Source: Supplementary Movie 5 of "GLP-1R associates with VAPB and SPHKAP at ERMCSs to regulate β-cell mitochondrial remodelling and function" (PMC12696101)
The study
The authors work with rat INS-1 832/3 insulinoma (β-cell) lines and with mouse and human islets. They ask how the GLP-1 receptor, when activated by agonists such as exendin-4, signals inside the cell and whether this affects mitochondria and β-cell function.

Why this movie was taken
It is part of the tests of acute agonist effects on mitochondria. It shows wild-type INS-1 832/3 cells exposed to exendin-4; a companion movie shows vehicle-exposed cells. Red is mCherry-Drp1, a tagged mitochondrial fission protein; blue is mito-BFP, which marks mitochondria. Single-panel time-lapse confocal imaging, one image every 6 s, 36 frames (about 3.5 min if none were dropped), played at 5 frames per second. Acquisition starts 60 s after exposure (the legend says "post-vehicle", probably a slip for exendin-4). No clock or scale bar is visible in the frames supplied.

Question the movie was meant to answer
After exendin-4, where is Drp1 relative to the mitochondria, and does its distribution or the mitochondria change over time?

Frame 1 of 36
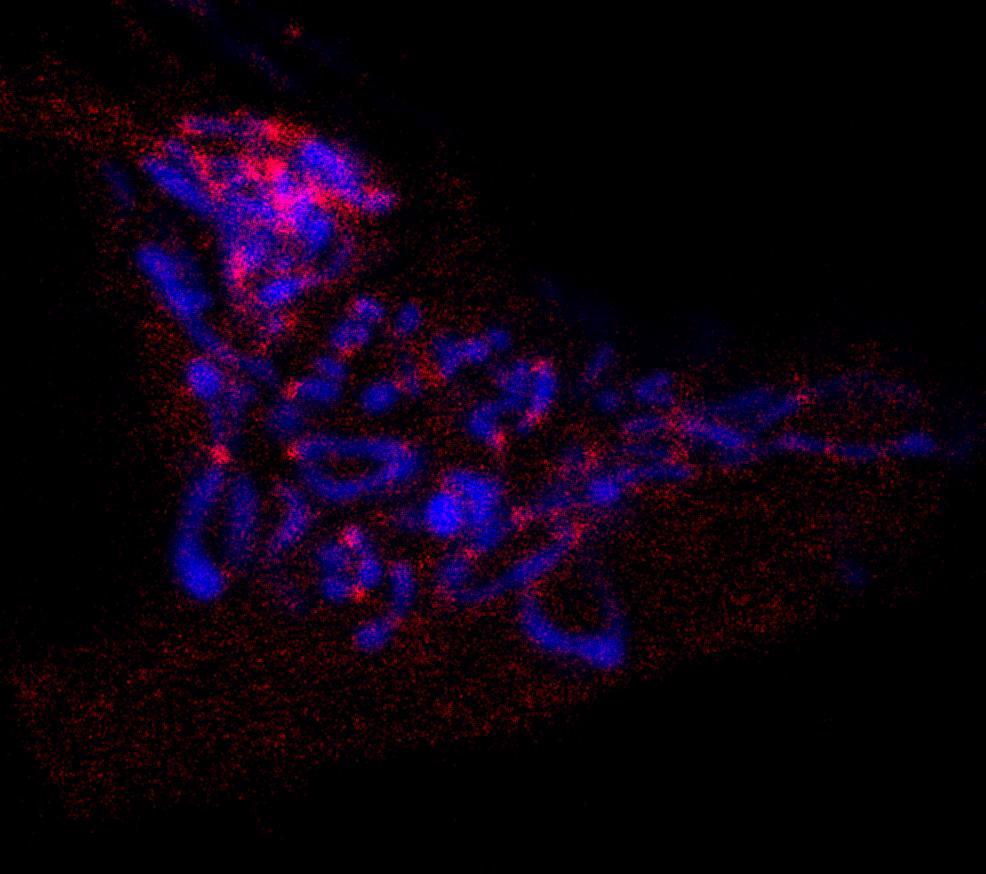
A β-cell depends on its mitochondria to turn glucose metabolism into the ATP that closes K-ATP channels and triggers insulin release, and it constantly reshapes them by fusion and fission. Drp1 drives fission: it cycles between a cytosolic pool and the outer membrane, where it assembles into rings that constrict the tubule. Exendin-4 activates the GLP-1 receptor and raises cAMP. In other cells, PKA phosphorylation of Drp1 restrains fission, so the experiment asks whether the agonist shifts Drp1 or mitochondrial shape within minutes.

About a minute into exposure, what is probably one flattened cell holds a mixed mitochondrial population: short rods and spheres, curved or looped tubules, and longer strands running into a tapering extension. mCherry-Drp1 occupies both pools, as a faint cytosolic haze reaching mitochondria-free periphery and as foci on or beside mitochondria. Some foci sit at the end of a loop or between neighbouring mitochondria, plausible fission sites, though a single frame cannot show whether they are active. Drp1 is strongest within a dense mitochondrial cluster at one side, where overlapping organelles in a thicker region may exaggerate association. Without a pre-agonist frame, this is the starting reference, not evidence of a response; tagged Drp1 expression may itself influence mitochondrial shape.

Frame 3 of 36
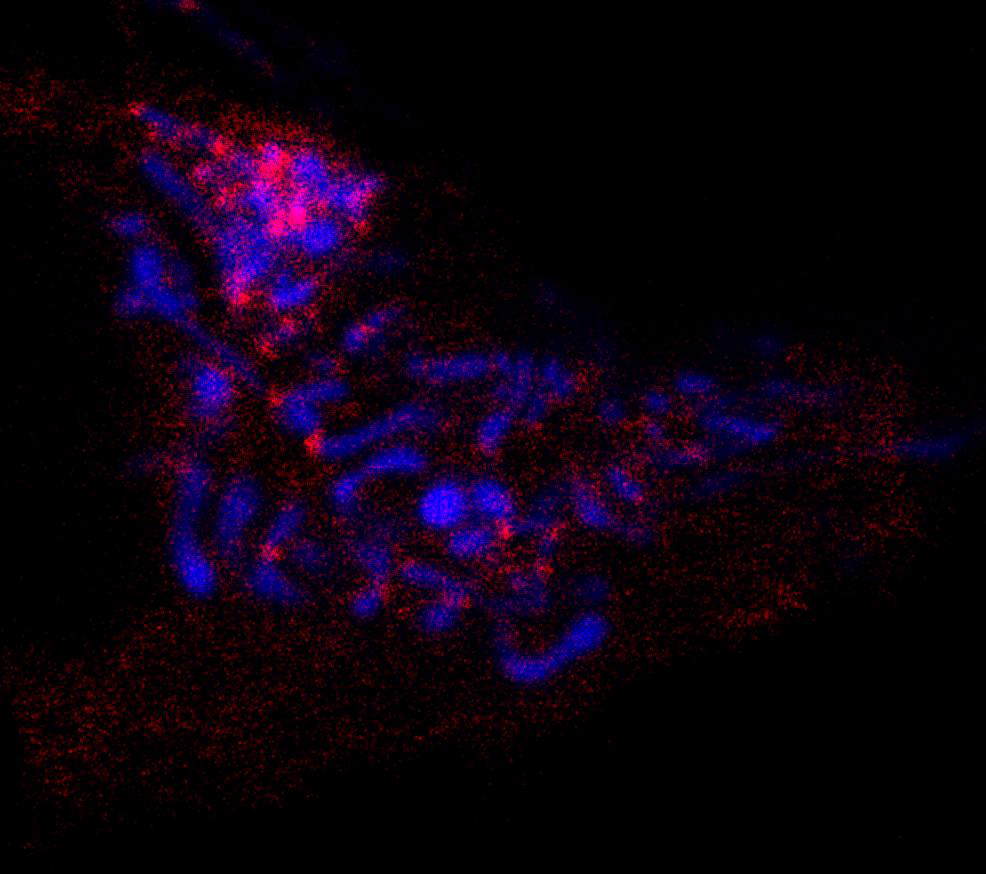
Within about 12 s the mitochondria rearrange quickly, and some may be dividing while Drp1 stays at their ends and junctions. The central looped mitochondrion no longer forms a closed outline: its place is taken by two roughly parallel rods. A Drp1 focus that sat at one end of the loop now appears to lie in the narrow gap between one rod and a bent neighbour. At the intermediate time point that rod and neighbour looked nearly continuous, so Drp1-driven scission is plausible, but a brief touch followed by separation would look the same. Nearby, a compact mitochondrial clump resolves into rounded bodies with Drp1 beside them, and strands in the extension now appear as shorter pieces.

Movement through the thin optical section could also break these outlines, and 6 s sampling makes identities uncertain. The dense cluster remains Drp1-rich and the cytosolic haze persists, so there is no clear cell-wide shift of Drp1 onto or off mitochondria. Ordinary β-cell mitochondrial dynamics could explain all of this without exendin-4.

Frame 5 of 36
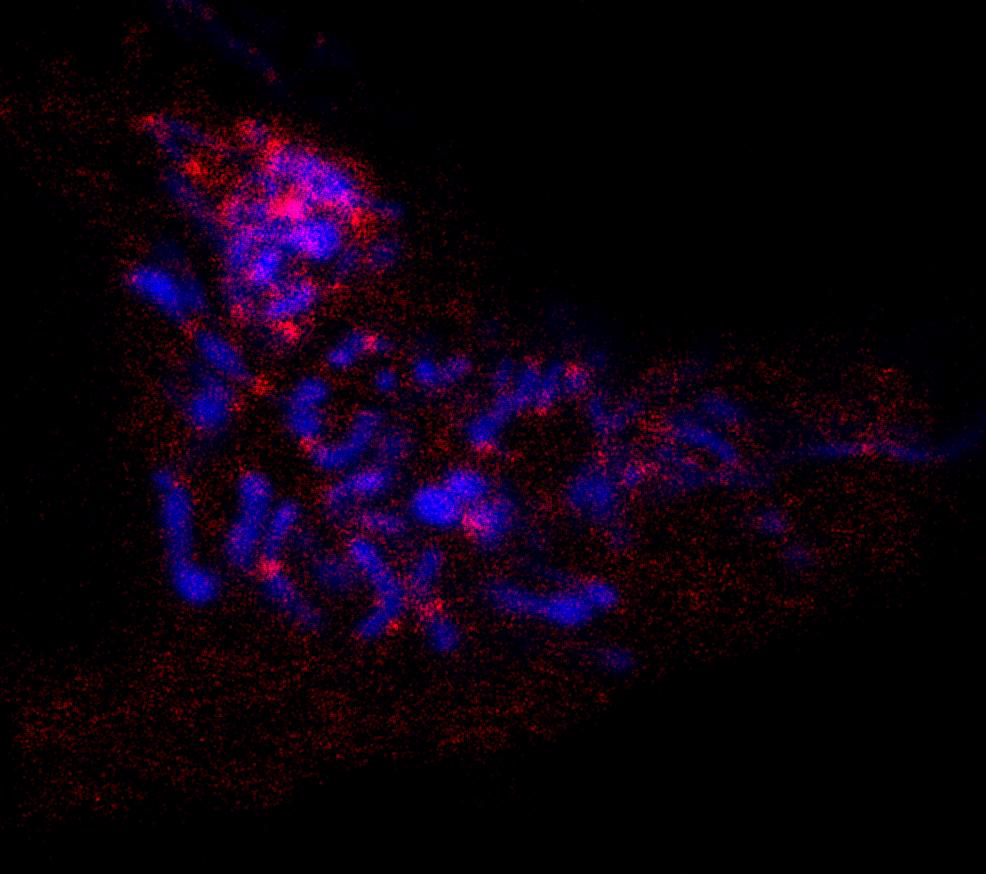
Drp1 is staying at selected mitochondrial contacts for longer than the mitochondria keep their shapes. Two foci, one between the bent mitochondrion and its neighbouring rod and one joining two short segments lying end to end nearby, persist for about 12 s while the organelles around them shift. Neither pair separates clearly, so these foci could be stable assemblies that have not yet cut, or Drp1 left at ends after an earlier division.

Along the cell edge, a branched mitochondrion and its thin strand resolve into separate rods with faint Drp1 near the gap, a plausible fission. The longer rod near the centre also becomes short pieces, but no distinct focus marks the break, so tilting out of the section is equally possible. Conversely, the rounded bodies I described as resolving from a clump have regrouped, which weakens fission as the explanation there: contact or overlap could produce both changes. The Drp1-rich cluster and cytosolic haze persist, with no clear net redistribution.

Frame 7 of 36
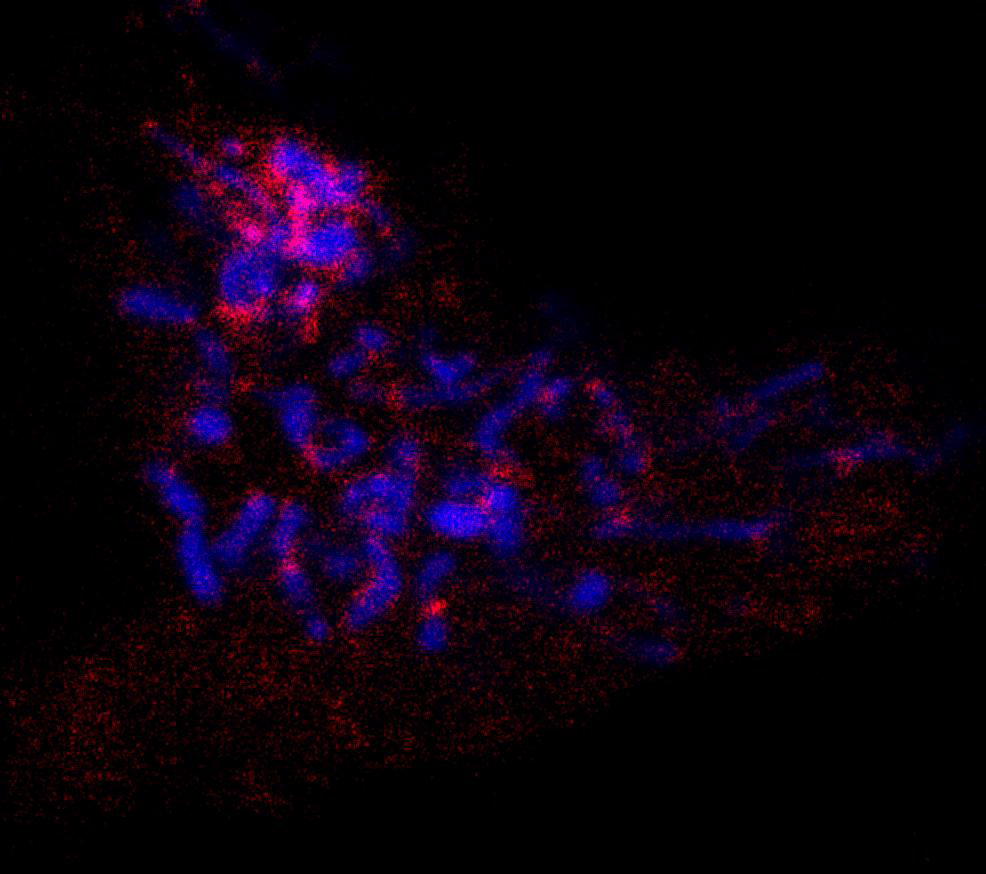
Drp1 is marking mitochondrial junctions that mostly do not cut within this interval. The short segments lying end to end now read as a nearly continuous strand with Drp1 partway along it. A second focus fades at the intermediate time point, then looks compact between a rod and a small sphere, consistent with an assembled ring or a contact still holding. Nearby, an arc-shaped mitochondrion curls toward a ring while Drp1 stays where it meets its neighbour, so shape change there does not require scission.

The best fission candidate is the elongated mitochondrion near the lower cell edge: it becomes two bodies, then only a rounded one is clear. Drp1 sits at the far end of the smaller piece rather than in the gap, and that piece may have left the focal plane.

Within the dense cluster, Drp1 now outlines larger rounded mitochondria and fills spaces between them, which supports my caution that overlap exaggerated its association. No cell-wide Drp1 shift is evident.

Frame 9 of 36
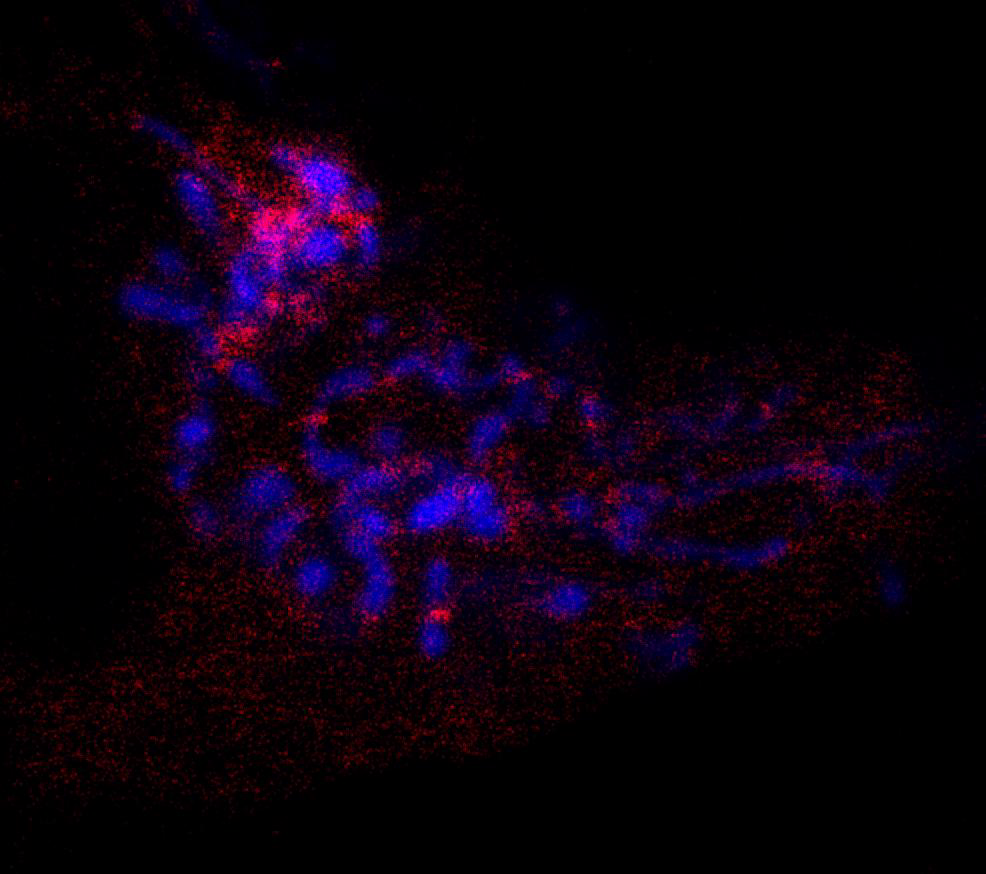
Drp1 holds its place at constrictions while the mitochondria around it swing and lengthen, so an occupied site need not be cutting. The arc that was curling toward a ring opens instead, and its neighbouring rod pivots about the Drp1 focus between them. By the end they form a long C-shaped chain with Drp1 still at the narrow bend. End-to-end contact or fusion could build this chain; overlapping outlines could mimic it. The rod and small sphere near the lower edge also remain paired across a compact Drp1 band, consistent with a stalled or slow assembly, or with a tether.

Beside the dense cluster, a strand that briefly looks continuous across a Drp1 focus then appears interrupted there, making it this interval's best fission candidate. By contrast, the Drp1-marked strand of end-to-end segments and the long rod at the cell edge lose their outlines, probably partly by leaving the optical section.

Drp1 shifts locally within the cluster, but the cytosolic haze persists and no cell-wide recruitment or release is evident.

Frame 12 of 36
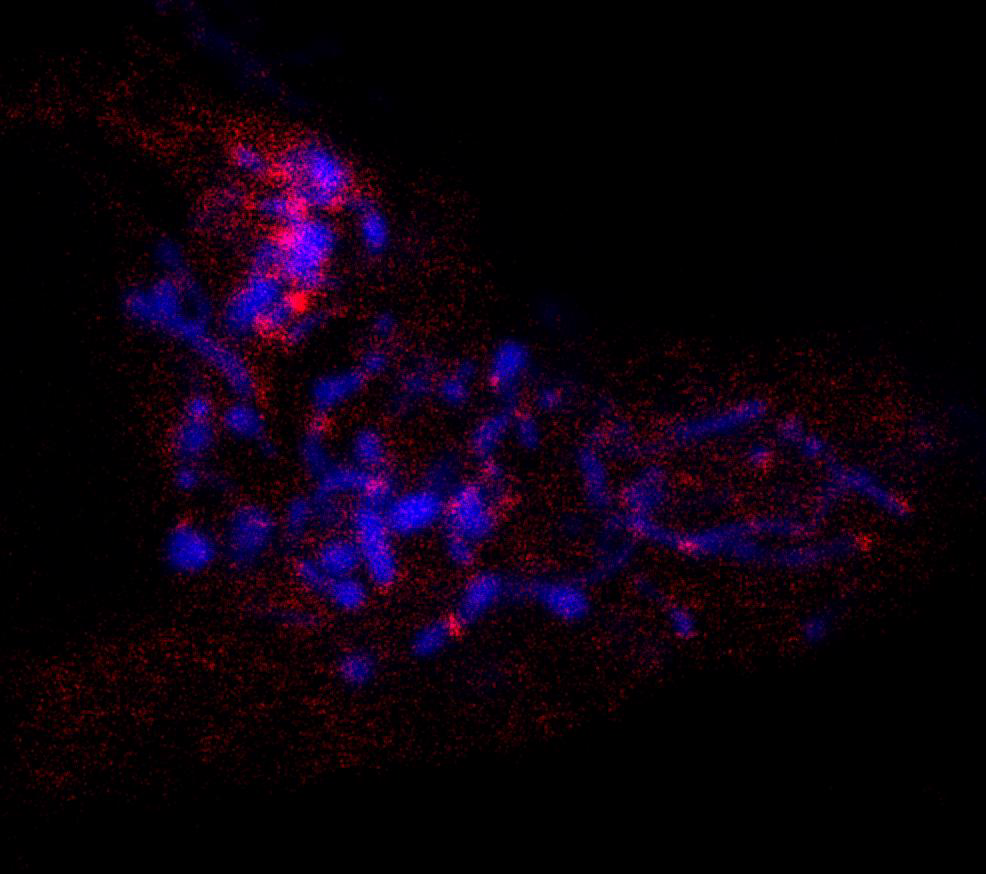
Drp1 is riding along with moving mitochondria, and its longest-lived sites still do not cut. The Drp1-banded rod and sphere near the lower cell edge pivot together and line up with a neighbouring mitochondrion, forming a chain; the band holds for the full 18 s, favouring a stalled assembly or tether over imminent scission. That neighbour is probably the rounded body left by my earlier fission candidate at this edge. Within 6 s it again shows two lobes joined by a thin neck, so a piece leaving the optical section, or refusion, now explains that event better than lasting fission.

In the extension, a strand's tip advances outward with Drp1 at its end, perhaps pulled along microtubules by motors. The C-shaped chain loses its far arm at a site with only faint Drp1, while the focus at its bend remains. Beside the dense cluster, a long continuous tubule now runs through what is probably another earlier fission candidate, weakening that reading too.

At the cluster's inner edge, diffuse Drp1 gives way to a compact bright focus, plausibly local assembly. The cluster itself has narrowed: since the start its mito-BFP has fallen by about a third and its Drp1 by about a sixth, most simply through organelles leaving the section. The cytosolic haze persists, so this is not cell-wide recruitment.

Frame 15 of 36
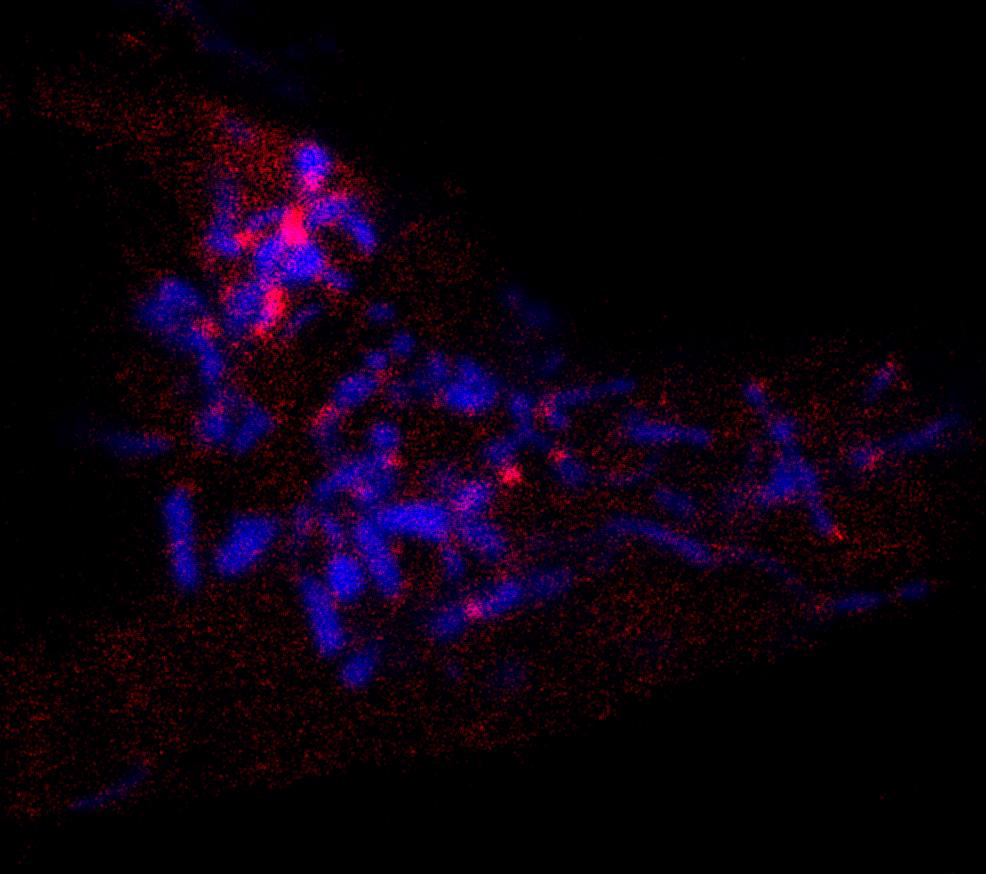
Drp1 is condensing into compact foci at several mitochondrial contacts, which fits local assembly from diffuse or loosely bound protein. Near the centre, a diffuse patch beside a short mitochondrion tightens over about 12 s into a bright spot. In the dense cluster, Drp1 also concentrates between rounded bodies, while the inner-edge focus I noted earlier persists and stretches along its neighbour. Foci drifting into the optical section could add to this, and the cytosolic haze persists, so cell-wide recruitment is not established.

Assembly still does not predict cutting: the banded chain near the lower edge now reads as a nearly continuous rod with Drp1 partway along it. The long tubule beside the cluster appears shorter, but its new focus lies away from the break.

A sphere at the cell margin becomes a rod within 6 s, and a central rod briefly looks round before lengthening again. Tilting explains this best, so some "spheres" in my earlier notes were probably rods seen end-on, not fragments. Strands in the extension rapidly bend and regroup, with Drp1 at some tips.

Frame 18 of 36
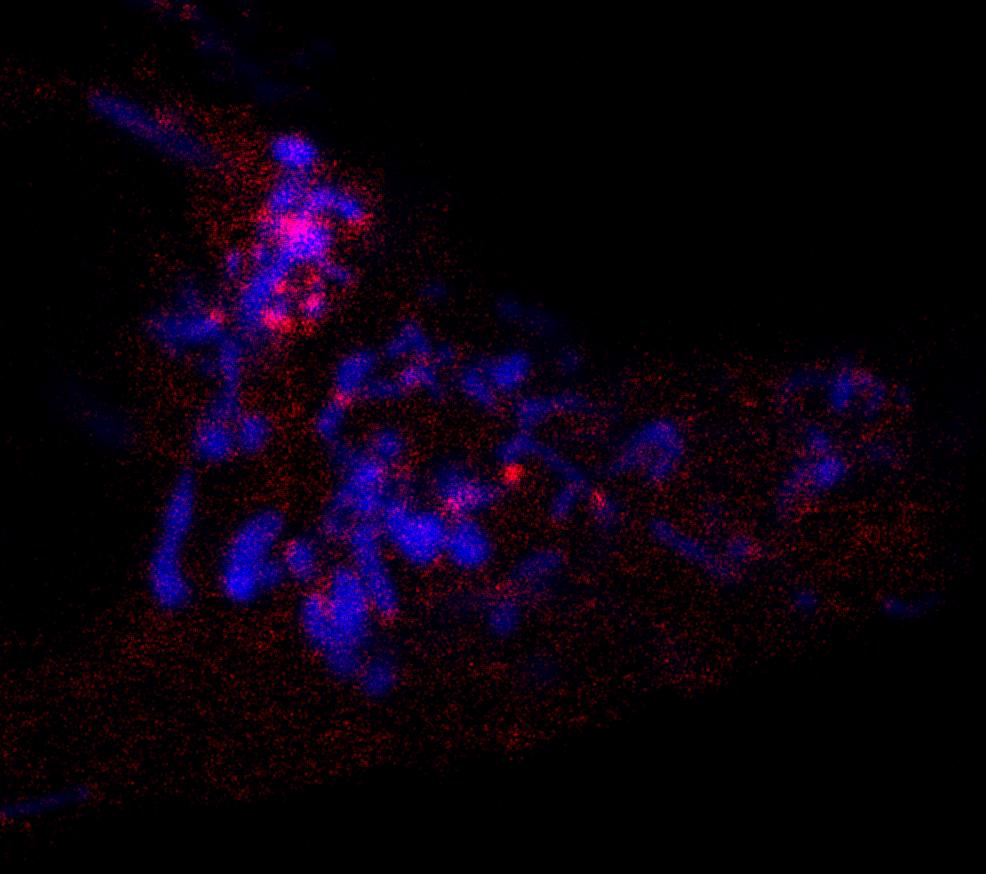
Drp1 at one long-held site now comes closest to marking a completed cut. The banded chain near the lower edge narrows to a bright piece and a dim one with Drp1 between them; the bright piece rounds up, and by the end two faint bodies remain without a clear focus. Fission followed by Drp1 disassembly fits, but both pieces dim, so loss of focus remains possible.

The central focus that I read as condensing nearly vanishes and then returns at about the same place within 18 s, which weakens local assembly in favour of focal drift or rapid turnover. In the dense cluster, the lower Drp1 streak resolves into several puncta, suggesting separate assemblies on crowded membranes. Another focus still bridges two short mitochondria without visible scission.

In the extension, a rod curls toward a ring without obvious Drp1, while a long mitochondrion appears beyond the cluster, probably transported outward or brought into focus. The cytosolic haze persists, with no clear cell-wide shift.

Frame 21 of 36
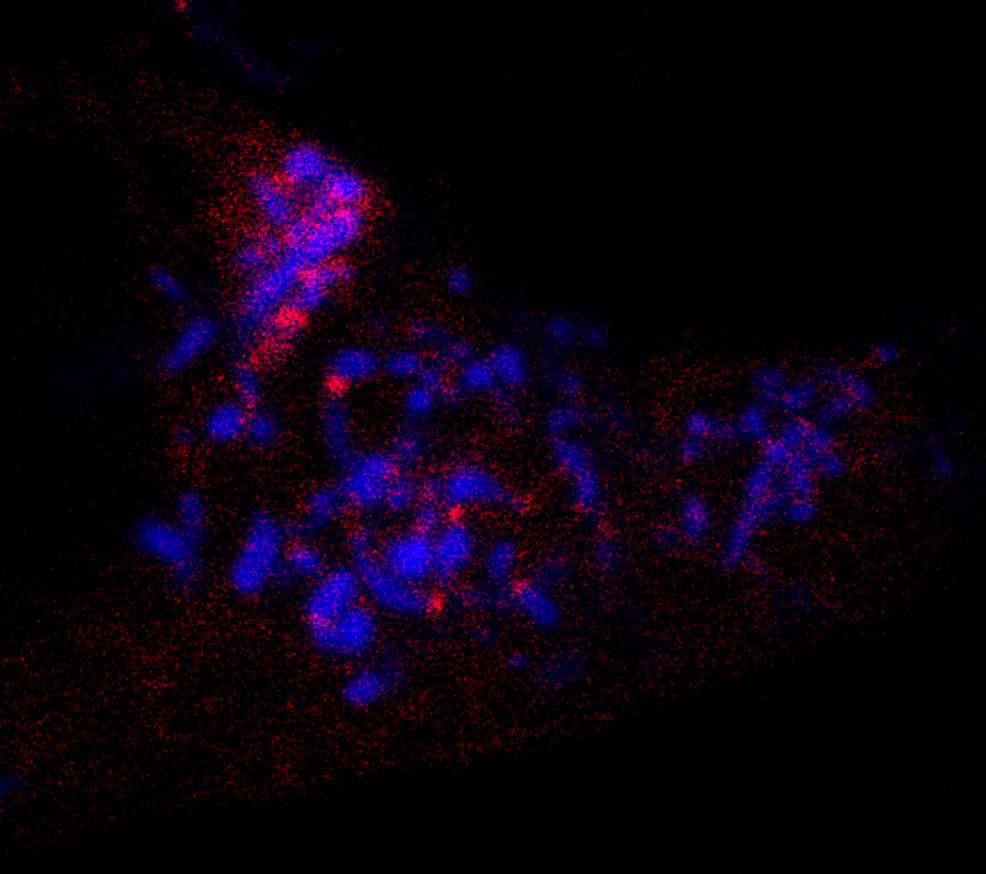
Drp1 re-brightens at a mitochondrial junction that it has occupied for most of the movie, so this is reinforcement of an old assembly rather than new recruitment. The site bridging the two short mitochondria is the one I described between rod and bent neighbour at 12 s and at the bend of the C-shaped chain later. After about 108 s there, Drp1 first loosens while the pair reads as one curved tubule, then roughly doubles in contrast over 12 s into a compact focus between a thick upper piece and a dim lower strand. They have not clearly parted. In U2OS cells most Drp1 puncta likewise do not lead to observed fission, and productive ones wait on average 76 s (PMC4755738).

At the base of the extension, Drp1 sits in a narrow neck between a mitochondrion and its dim terminal bulb, and both creep outward. A rod beside the dense cluster shows a small Drp1 spot at its contact, which fades before the rod swings free, fitting fission followed by disassembly or simple detachment.

The rod at the cell margin folds into a V without a Drp1 focus, so bending explains it better than division. In the cluster, separate puncta give way to a streak along aligned mitochondria, while extension mitochondria gather into a branched-looking group. The long mitochondrion beyond the cluster fades largely in place, favouring focal drift over my earlier suggestion of transport. Cytosolic Drp1 persists, with no clear cell-wide shift.

